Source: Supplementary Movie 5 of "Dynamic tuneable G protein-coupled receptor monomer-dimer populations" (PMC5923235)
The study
The authors use single-molecule and ensemble FRET, DEER spectroscopy and simulations to ask whether and how a G protein-coupled receptor, rat neurotensin receptor 1 (NTS1), pairs with itself. The receptor is made in E. coli, purified and put into an artificial lipid bilayer (DPhPC droplet interface bilayer); there are no cells.

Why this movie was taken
It is part of the single-molecule FRET imaging of diffusing receptors. NTS1 is labelled at the inner end of transmembrane helix 4 (T186C) with Cy3 (donor, green) or Cy5 (acceptor, red), about 1:4, at low density. TIRF microscopy with a 532 nm laser excites Cy3; red signal is expected mainly when a Cy5 receptor is within a few nanometres of a Cy3 receptor. Single panel: the two channels overlaid, large camera pixels, red and green display contrast set differently from Movies 1-3. 30 ms per frame, real time, 80 frames. No clock, scale bar or marker of the spot of interest is seen in the two frames checked.

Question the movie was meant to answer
How do the donor and acceptor signals of a single diffusing spot behave over time?

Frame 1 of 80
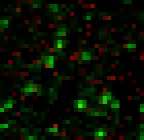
Rat NTS1 is a seven-helix receptor that, in cells, binds the peptide neurotensin and activates G proteins. Here the purified receptor sits alone in a fluid DPhPC bilayer, so any pairing must come from receptor and lipid, without cytoskeleton or cellular partners. Receptors should wander laterally, meet by chance, and stay together only as long as their helix contacts hold. The dye at the inner end of helix 4 reports this: a Cy3 receptor excited by the laser passes energy to Cy5 only within a few nanometres, so pairing should dim Cy3 while Cy5 lights up, and separation should reverse it. With Cy5 in roughly fourfold excess, most partners of a Cy3 receptor should carry acceptor.

At this moment the membrane is sparsely populated, and most detectable receptors are donor-dominated: more than a dozen separate Cy3 spots stand out, suggesting Cy3 receptors without a close acceptor, or paired with an unlabelled, bleached or donor-labelled one. Most acceptor-channel signal is scattered single pixels, probably largely camera noise. A few Cy3 spots have acceptor signal at their edge or overlapping them, which could be weak FRET, donor bleed-through or chance. One 30 ms frame cannot show diffusion or pairing; correlated changes within a moving spot would be the test.

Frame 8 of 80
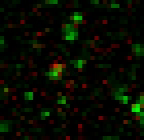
A receptor pair has probably formed or come into view near the middle of the membrane patch: within one frame, donor and acceptor signal appear together beside a lone Cy3 receptor, where there had been little of either, and a frame later both are bright in the same compact spot. Acceptor emission this far above the scattered noise suggests energy transfer to a Cy5 receptor a few nanometres away, while the surviving Cy3 light suggests the transfer is partial or switching within the 30 ms exposure.

The signal does not hold steady. It weakens, shrinks, is not clearly detectable one frame before the end, then returns as a broad patch, acceptor-rich on one side and donor-rich on the other. This could be one pair separating and re-forming, Cy5 blinking, or a pair drifting up to the neighbouring Cy3 receptor, whose images would overlap without contact. Donor and acceptor do not yet trade off cleanly.

The other Cy3 receptors shift between frames, as expected for lateral diffusion, and mostly stay donor-dominated over these 0.2 s.

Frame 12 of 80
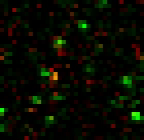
The receptor pair holds together: acceptor emission stays well above the noise in every frame of this roughly 0.12 s stretch, while the spot drifts only slightly. Two receptors passing by chance would probably separate to beyond FRET range in far less than one exposure, so continued energy transfer suggests a short-lived complex held by helix contacts.

Transfer within the spot varies. Donor and acceptor are first bright together, then acceptor dominates while Cy3 falls, and by now acceptor has weakened and a mixed signal remains. That middle step is the first hint of the opposite changes expected from FRET, perhaps because the two helix 4 ends moved closer or the dyes reoriented, though photon noise could contribute.

The donor-only signal beside it now stands apart, which favours my earlier reading of a pair overlapping a neighbouring Cy3 receptor rather than a pair splitting. Most other Cy3 receptors keep diffusing without clear acceptor signal; one above has some at its edge, too brief to call pairing.

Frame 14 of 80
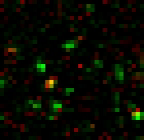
The paired receptors are travelling through the bilayer as one unit. Over these 60 ms, Cy3 and Cy5 signal move together while the neighbouring Cy3 receptor heads the other way, roughly doubling the gap between them. That strengthens the view that the neighbour was a separate receptor whose image overlapped the pair's. Sensitised Cy5 emission has now persisted in every frame for about 0.18 s, and because the spot is moving, a stuck or aggregated pair is less likely.

Transfer remains partial: acceptor stays strong, but the donor share rises in the latest frame. The helix 4 ends may have shifted apart slightly within an intact dimer, or the dyes reoriented, but with so few photons per frame noise is also possible.

Another Cy3 receptor appears on the pair's far side without joining it. The brightest Cy3 receptor, near the edge of the field, shows overlapping acceptor signal for two frames, which could be a brief encounter or donor bleed-through.

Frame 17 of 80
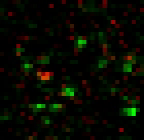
The receptor pair shifts into a higher-transfer state while staying together. Over these 90 ms its Cy3 emission falls, mostly in the last two frames, while Cy5 stays strong and by now dominates the spot. Cy3 cannot simply have bleached, because Cy5 depends on it for nearly all its excitation. More of its energy is probably going to Cy5, as if the helix 4 ends moved closer or the dyes reoriented within an intact dimer. Photon noise may exaggerate the change, but this is the clearest donor-acceptor shift so far. The pair keeps drifting as one unit, with transfer now sustained for about 0.27 s.

The neighbouring Cy3 signal broadens, then resolves into two dim spots: perhaps two donor receptors separating, which Cy3 alone cannot show were bound. The Cy3 receptor on the pair's far side nearly vanishes for one frame and returns, suggesting blinking.

The brightest receptor loses its acceptor overlap while Cy3 stays bright, so donor bleed-through now looks unlikely; a brief encounter or noise remains.

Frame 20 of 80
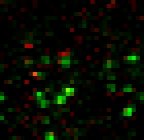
The receptor pair stops transferring energy abruptly: Cy5 emission, dominant 30 ms earlier, disappears within one exposure and only a dim Cy3 signal remains near the pair's last position for two frames. That Cy3 is no brighter than it was during transfer. Separation, or Cy5 going dark inside an intact dimer, should each have released the donor and brightened it, so neither explains the loss alone. The pair's Cy3 probably dimmed or blinked as well, or the remaining Cy3 belongs to another receptor. This is not a donor-acceptor exchange.

By now a small acceptor signal has returned beside the Cy3, which weakens permanent bleaching of either dye in the pair. Blinking within a surviving dimer is possible, since freely diffusing partners would usually drift apart in 60 ms; re-pairing, or one bright noise pixel, remains possible.

Elsewhere, two bright Cy3 receptors have drifted together until their images touch. They stay donor-dominated, with little acceptor overlap, so proximity alone cannot show binding. Another Cy3 receptor has acceptor signal at its edge in this frame only, too brief to call pairing.

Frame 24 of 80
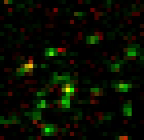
A second Cy3 receptor now seems to have picked up a Cy5 partner. Of the two bright Cy3 receptors whose images touched, the upper one gains strong acceptor signal, first clear 60 ms into this interval and kept through the last three frames. Two donors cannot produce this, so a Cy5 receptor, undetected until transfer began, has probably come within a few nanometres. Cy3 stays bright, so transfer is partial, or some donor light comes from the overlapping neighbour. That neighbour stays mostly donor-only and is slightly farther away by the end, arguing against a tight three-receptor complex.

Near the first pair's last position, both signals remain weak for three frames, then return together as a bright mixed spot, drawn out toward a donor-rich side. Joint dimming again fits fluctuation or blinking of the pair's Cy3 better than Cy5 blinking alone. Re-pairing or a newly arrived pair is also possible, since the dim stretch breaks the track.

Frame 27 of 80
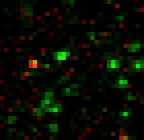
The first site again holds a receptor pair with strong energy transfer. Its mixed spot resolves within one frame into an acceptor-rich spot and a separate Cy3 receptor, which then fades away. Cy5 stays bright throughout and by now outweighs Cy3 in a compact spot. The donor-rich side was therefore probably an unpaired neighbour, and the pair has its own Cy3 sending much of its energy to Cy5. A clear Cy3 component remains, so transfer is partial. Whether this is the original dimer remains open.

The second pair loses transfer: Cy5 persists for one more frame, then vanishes within one exposure after about 0.12 s, while Cy3 remains, dimmer. Separation should have brightened Cy3, so Cy5 blinking or bleaching, or separation combined with Cy3 fluctuation, are all possible. Its lower Cy3 neighbour diffuses away, further weakening a three-receptor complex.

At the field's edge, acceptor-rich signal persists in all four frames and gains donor signal in the last, suggesting a third pair, though it is partly cut off.

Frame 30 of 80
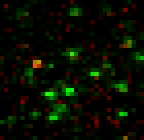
The first site's receptor pair remains assembled and keeps transferring energy at an intermediate level. Cy5 stays bright in every frame of these 90 ms and Cy3 stays visible in the same compact spot. Cy3's share is slightly higher from the second frame, but the change is no larger than the scatter between frames, so a rearrangement of the helix 4 ends is not shown. Another Cy3 receptor lies just below the pair and briefly overlaps its image, so it may have added some of this donor light; it is separate by now while the pair's own signal stays mixed, so the partial transfer belongs to the pair. The pair drifts only a little.

The edge pair keeps its mixed signal, now for seven frames, which strengthens it as a real, if truncated, pair. A Cy3 receptor nearby in the upper membrane has acceptor signal at its side, overlapping it only in the latest frame, so pairing is tentative.

A central Cy3 receptor brightens progressively without any acceptor signal to lose, so its donor gain cannot be read as separation.

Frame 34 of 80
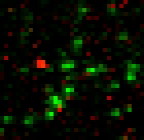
The receptor pair at the first site moves into a high-transfer state without coming apart. Over these 120 ms Cy5's share of the displayed signal rises from about 64% to 84%, with most of the Cy3 lost in the first step, while the combined signal ends almost where it began. That trade points to more efficient transfer rather than a dimming donor. Cy5 has persisted since the site brightened again, about 0.3 s, so one dimer has probably shifted from an intermediate to a closer arrangement. Freely tumbling dyes average their orientation within nanoseconds, so a change lasting tens of milliseconds suggests helix 4 ends moving or a dye temporarily sticking.

The tentative upper pair gains stronger Cy5 at its side for two frames, then loses it within one exposure, leaving dim Cy3: separation or Cy5 blinking. In the crowded lower group, acceptor overlaps a Cy3 receptor, vanishes for a frame, returns at the same place nearly as bright as in the main pair, then weakens to the Cy3's edge, so this is probably another brief or blinking pair. The edge pair turns donor-dominated for one frame before acceptor returns, so its transfer is less steady than I described.

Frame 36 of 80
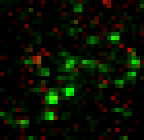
The receptor pair at the first site is still transferring energy, but its high-transfer burst fades. Over these 60 ms its Cy5 emission falls from a compact, saturated spot to a weaker mixed one, while Cy3's share rises only slightly as the pair drifts. A simple move of the helix 4 ends apart should have returned the lost acceptor light as donor light. The total drops instead, so Cy3 fluctuation, partial Cy5 blinking, or blur from faster motion are as likely as a rearranged dimer. A dim Cy3 receptor now beside the pair may add donor light.

In the crowded lower group, acceptor signal stays at the edge of the Cy3 patch for one more frame, then vanishes while Cy3 becomes brighter and compact. This resembles a partner leaving, but the patch had been elongated, so two Cy3 receptors drifting into overlap could produce the same brightening. The Cy3 receptor next to it also brightens without losing any clear acceptor signal in that step, showing that donor gain alone is weak evidence of separation.

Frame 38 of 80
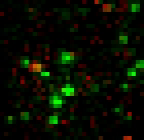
The receptor pair at the first site stays together and settles into an intermediate-transfer state. Its Cy3 share rises in the first step while Cy5 remains, then both signals strengthen in the same compact spot as the pair shifts about two camera pixels. Cy3 and Cy5 travel together while the flanking Cy3 receptors barely move, so most of the donor light probably belongs to the pair, although one neighbour's image now touches it. The joint recovery suggests that part of the earlier dimming was dye fluctuation or motion blur rather than separation. A modest helix 4 or dye rearrangement could still explain the higher donor share. Transfer at this site has now lasted about 0.4 s.

At the membrane patch's upper edge, an acceptor-rich spot moves into view and gains donor signal, supporting a truncated receptor pair there. In the lower group, two bright Cy3 receptors draw closer with little acceptor signal, so their proximity alone does not show pairing.

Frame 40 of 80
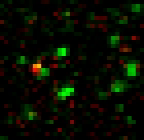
The receptor pair at the first site stays assembled and keeps transferring energy, now for nearly 0.5 s. Cy5 strengthens in the latest frame while Cy3 light remains, so this looks more like brighter overall emission than a donor-acceptor exchange. The donor-rich side of the pair faces away from the touching Cy3 neighbour, which supports the pair having its own Cy3 and only partial transfer.

In the lower group, the two bright Cy3 receptors continue to converge until their images merge, and two more merge near the right edge. Neither merger lights up Cy5, as expected for donor-labelled receptors: they could be bound or merely closer than the optics resolve.

An upper-right Cy3 receptor overlaps acceptor signal for one frame, then lies apart from a weak mixed spot. A released Cy5 receptor should go dark, so that spot is probably noise or another dim pair. The upper-edge pair fades at the border, either leaving view or losing transfer.

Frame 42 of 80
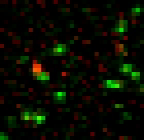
The receptor pair at the first site stays assembled and may shift slightly toward higher transfer. Over 60 ms its compact spot stays in place and keeps strong Cy5, while the Cy3 light that belongs to it falls by roughly a quarter. The touching Cy3 neighbour keeps its own signal, so the loss is not the neighbour's, but it is small enough to be scatter between frames. A dimer changing arrangement, or a dye reorienting, is possible rather than shown; transfer has now lasted over 0.5 s. The neighbour lingers but stays about two camera pixels away, too far for contact.

The two merged Cy3 receptors near the right edge separate in the next frame, so their merger was probably optical overlap or a very brief encounter. The lower merged group shrinks to one spot, so one receptor left, blinked or bleached.

The dim mixed spot in the upper right persists and drifts, favouring a weak receptor pair over the noise I suggested. A small Cy5 spot appears centrally for two frames with almost no Cy3: possibly a high-transfer pair, but noise or direct Cy5 excitation remains possible.

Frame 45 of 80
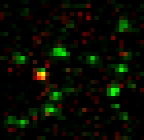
The receptor pair at the first site stays assembled, but the Cy3 receptor beside it now closes in until the two images merge. Cy5 emission dips for one frame without a matching donor rise in the pair, favouring dye fluctuation or motion blur over separation. It then recovers, with Cy3 light moving from the pair's flank to overlap it in a compact mixed spot. The added Cy3 therefore probably belongs at least partly to the neighbour, and cannot be read as the helix 4 ends moving apart. A three-receptor contact is possible, but so are optical overlap or the neighbour going dark while the pair's own Cy3 brightens.

In the lower group, two Cy3 receptors steadily diffuse apart, at least doubling their gap in 90 ms without clear acceptor involvement, so their earlier closeness was not lasting.

The weak upper-right pair persists, strengthening that reading. The central Cy5-only spot is gone by the next frame, leaving noise or direct excitation open.

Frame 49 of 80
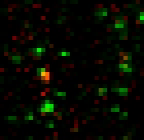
The receptor pair at the first site remains assembled, with energy transfer now sustained for roughly 0.75 s. For four frames Cy3 and Cy5 are both strong in one compact spot. In the latest frame Cy3 falls and acceptor dominates, leaving a dim donor flank on the side away from the acceptor-rich part. That pattern suggests the merged Cy3 neighbour was only passing and is separating or dimming, which weakens a stable three-receptor contact, though a return of the pair to higher transfer would look similar.

Elsewhere, donor receptors separate. The broad Cy3 patch above the pair resolves into two receptors about six camera pixels apart. A bright receptor on the right stretches into a band, then appears as two dimmer spots, so it was probably two overlapping donors. One overlaps weak acceptor signal for a single frame, too little to call pairing.

The weak upper-right pair keeps its acceptor signal in every frame while a Cy3 receptor below comes to touch its image; whether they make contact is unresolved.

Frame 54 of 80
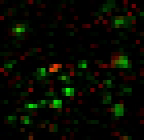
The receptor pair at the first site sheds its Cy3 neighbour and remains a dimer in its high-transfer state. Over 150 ms the donor flank draws away until dark membrane separates it from the acceptor-rich spot, yet Cy5 stays bright throughout. Cy5 needs a donor within a few nanometres, so the departing Cy3 receptor was not its partner. This supports a passing neighbour and weakens a stable three-receptor contact. The pair's own Cy3 share stays low after the first step or two, so part of the earlier mixed signal was probably the neighbour's light, though a return to closer helix 4 ends could add to the change. Transfer has now lasted about 0.9 s.

The weak upper-right pair overlaps the Cy3 receptor that approached it. Acceptor signal stays mainly on one side and fluctuates without a clean donor exchange, leaving contact unresolved. The lower donor receptors spread into changing chains with little acceptor signal, as expected for free diffusion.

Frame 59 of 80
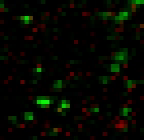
The receptor pair at the first site goes dark after about 1 s of energy transfer. Its Cy5 dips for one frame, returns strongly with very little Cy3, weakens, then disappears within one exposure. No bright Cy3 appears in its place, as separation should produce, so loss of the pair's Cy3 by bleaching or blinking is the likeliest cause: without a working donor, Cy5 goes dark too. The dimer may therefore still be intact. A dim Cy3 patch a few camera pixels away could be a freed donor, but faint donor signal was already there.

The weak upper-right pair loses Cy5 while Cy3 persists and resolves into two donor spots. One may be the pair's own Cy3, unquenched by separation or Cy5 loss.

Another pair probably enters from the lower edge, its mixed signal becoming broad and acceptor-rich. In the lower group, one Cy3 receptor overlaps acceptor strongly for two frames, then only at its edge: possibly a brief encounter.

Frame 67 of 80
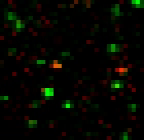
A receptor pair lights up in a high-transfer state, then shifts stepwise toward lower transfer without coming apart. After two more dark frames, strong Cy5 with little Cy3 appears within one exposure, less than two camera pixels from where the first pair went dark about 0.1 s earlier. Acceptor spots this bright are rare elsewhere in the membrane, so this is probably the same pair re-lit, its dark gap being blinking rather than the bleaching I allowed; rapid re-pairing or a new pair remains possible. Over the next 120 ms Cy5's share of the displayed signal falls from about 86% to 60% while the total drops only about a tenth, before Cy3 falls back partly in the latest frame. The nearest Cy3 receptors stay separate, so this donor gain probably belongs to the pair. It is the cleanest donor-acceptor exchange so far, fitting helix 4 ends moving apart within a dimer, or dyes reorienting.

The lower-edge pair's acceptor signal fluctuates, then disappears in the last two frames while Cy3 appears nearby: separation, Cy5 loss or another receptor arriving. On the right, strong acceptor with little Cy3 shows for the first two frames, weakens, and becomes equally strong again in the latest, so a blinking pair or repeated encounters there are likely.

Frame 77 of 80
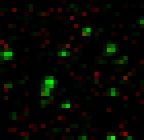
The central receptor pair returns to high transfer, then stops emitting. Within 60 ms Cy5 brightens as Cy3 nearly vanishes, so the earlier shift to lower transfer was reversible, fitting helix 4 ends moving within one dimer or a dye reorienting. Cy5 then weakens over two frames and is gone by the third. Cy3 light appears beside it, but most comes from another Cy3 receptor that hardly moves and whose image the pair has just drifted up to; the pair's own Cy3 does not rise. Both of its signals fall together, so loss of its Cy3 by bleaching or blinking fits best, as when the first pair went dark. The stationary receptor brightens, though by less than a released donor should add, so separation is not excluded. The pair has not clearly re-lit since.

The right-hand acceptor signal weakens, builds over several frames, drops for one, recurs strongly with Cy3 once, then disappears, favouring a blinking pair or repeated encounters over one noise event. Near the lower edge, Cy5 overlaps Cy3 intermittently before Cy3 dominates, probably a brief encounter.

In the lower group, a dim Cy3 receptor diffuses up to the brightest one until their images merge. Cy5 stays weak, so binding between these donors cannot be judged.

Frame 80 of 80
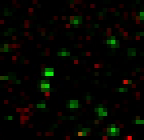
The lower group's two merged Cy3 receptors come apart within one frame and stay about three camera pixels apart, so their merger was probably optical overlap or a very brief contact. The lower one keeps weak acceptor signal overlapping its Cy3, too faint to separate partial FRET from noise or bleed-through.

On the right, a probable receptor pair lights up: strong Cy5 with little Cy3 appears within one exposure, gains donor light a frame later, then shrinks to a compact acceptor-rich spot. A Cy3 receptor below stays resolved from it, so the pair probably has its own, strongly quenched donor. It lies within about two camera pixels of where the earlier right-hand pair was last bright 90 ms before, so that pair re-lit is likelier than a new encounter. A diffuse Cy5 patch at lower left lasts one frame, too short to interpret.

The central pair does not clearly re-light. Across the movie, probable NTS1 pairs vary in transfer in bare lipid, the longest unbroken stretch lasting about 1 s. Dark gaps with signal returning nearby mean that dye blinking prevents reading each loss as separation.

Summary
NTS1 receptors diffuse in a bare DPhPC bilayer and appear to pair transiently, with no cellular partners. A Cy3 receptor lights Cy5 only when the two helix 4 ends come within a few nanometres. Throughout the 2.4 s, most visible Cy3 receptors stay donor-dominated, and several drift into overlap and apart again without lighting Cy5.

A probable pair appears within the first 0.05 s, is steadily bright from about 0.2 s, moves as one unit, shifts to higher transfer near 0.45 s and loses Cy5 at about 0.51 s. A pair at the same site, perhaps the same one, is bright again by 0.7 s and transfers energy for about 1 s. It varies between intermediate and high transfer while a Cy3 neighbour arrives and leaves, then goes dark by 1.74 s. At 1.83 s a pair lights up less than two camera pixels away, probably this one re-lit. It lowers its transfer by 1.95 s, recovers by 2.04 s and is dark by about 2.13 s. Briefer probable pairs appear elsewhere, including a blinking one on the right at the end.

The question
The movie answers partly. In probable pairs, Cy3 and Cy5 travel together, and their balance changes within a persistent spot. Opposite changes, as FRET predicts, are cleanest in frames 62–69, with frames 14–17 and 30–34 next. Over all bright frames the two signals are not anticorrelated, because overall brightness also varies and a Cy3 neighbour overlaps the pair in frames 43–50. Losses of transfer are not clean: Cy5 vanishes at frames 18 and 59 without the Cy3 recovery that separation should give, and in frames 69–72 both dyes of the pair fade together beside a nearly stationary Cy3 receptor. Dye blinking or bleaching therefore competes strongly with separation. The intended spot is unmarked, but the first-site pair, with its gaps, matches the authors' caption of intensity fluctuation within a dimeric FRET trajectory. Sustained pairing and variable transfer are supported; a complete bind-and-release cycle is not shown.

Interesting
1. A persistent pair reversibly changes transfer: intermediate in frames 27–30, high by 34, intermediate again by 37–39, and in frames 62–69 from high to lower and back. The combined signal is almost conserved in frames 30–34 and 62–66. NTS1 dimers may switch arrangements over tens of milliseconds, though sticking dyes could mimic this. Moderate confidence in the changes, low in the cause. Test: alternating Cy3/Cy5 excitation with dyes at several helix positions, checking whether levels recur.

2. A Cy3 neighbour overlaps the pair, then leaves while Cy5 persists (frames 42–54). The dimer may not readily recruit a third receptor, but contact was never demonstrated. Moderate confidence in the departure, low in the interpretation. Test: three-colour FRET and bleaching-step counting across receptor densities.

3. The pair's signal returns near where it was lost after about 0.1 s of darkness (frames 59–61), so one complex may have survived the gap. Counting each loss as dissociation would then shorten apparent lifetimes. For comparison, dopamine D2 receptor dimers in cells were reported to last about 0.07 s (PMC5913388) or 0.5 s (PMC5018964). Moderate confidence that it is the same pair. Test: direct Cy5 excitation during the gaps.

4. Most Cy3 receptors lack Cy5 signal despite the acceptor excess. Monomers probably dominate at this density, unless many partners are unlabelled, dark or arranged for weak transfer. Moderate confidence. Test: measure labelling efficiency, directly excite Cy5, and titrate receptor density to see whether the paired fraction rises.

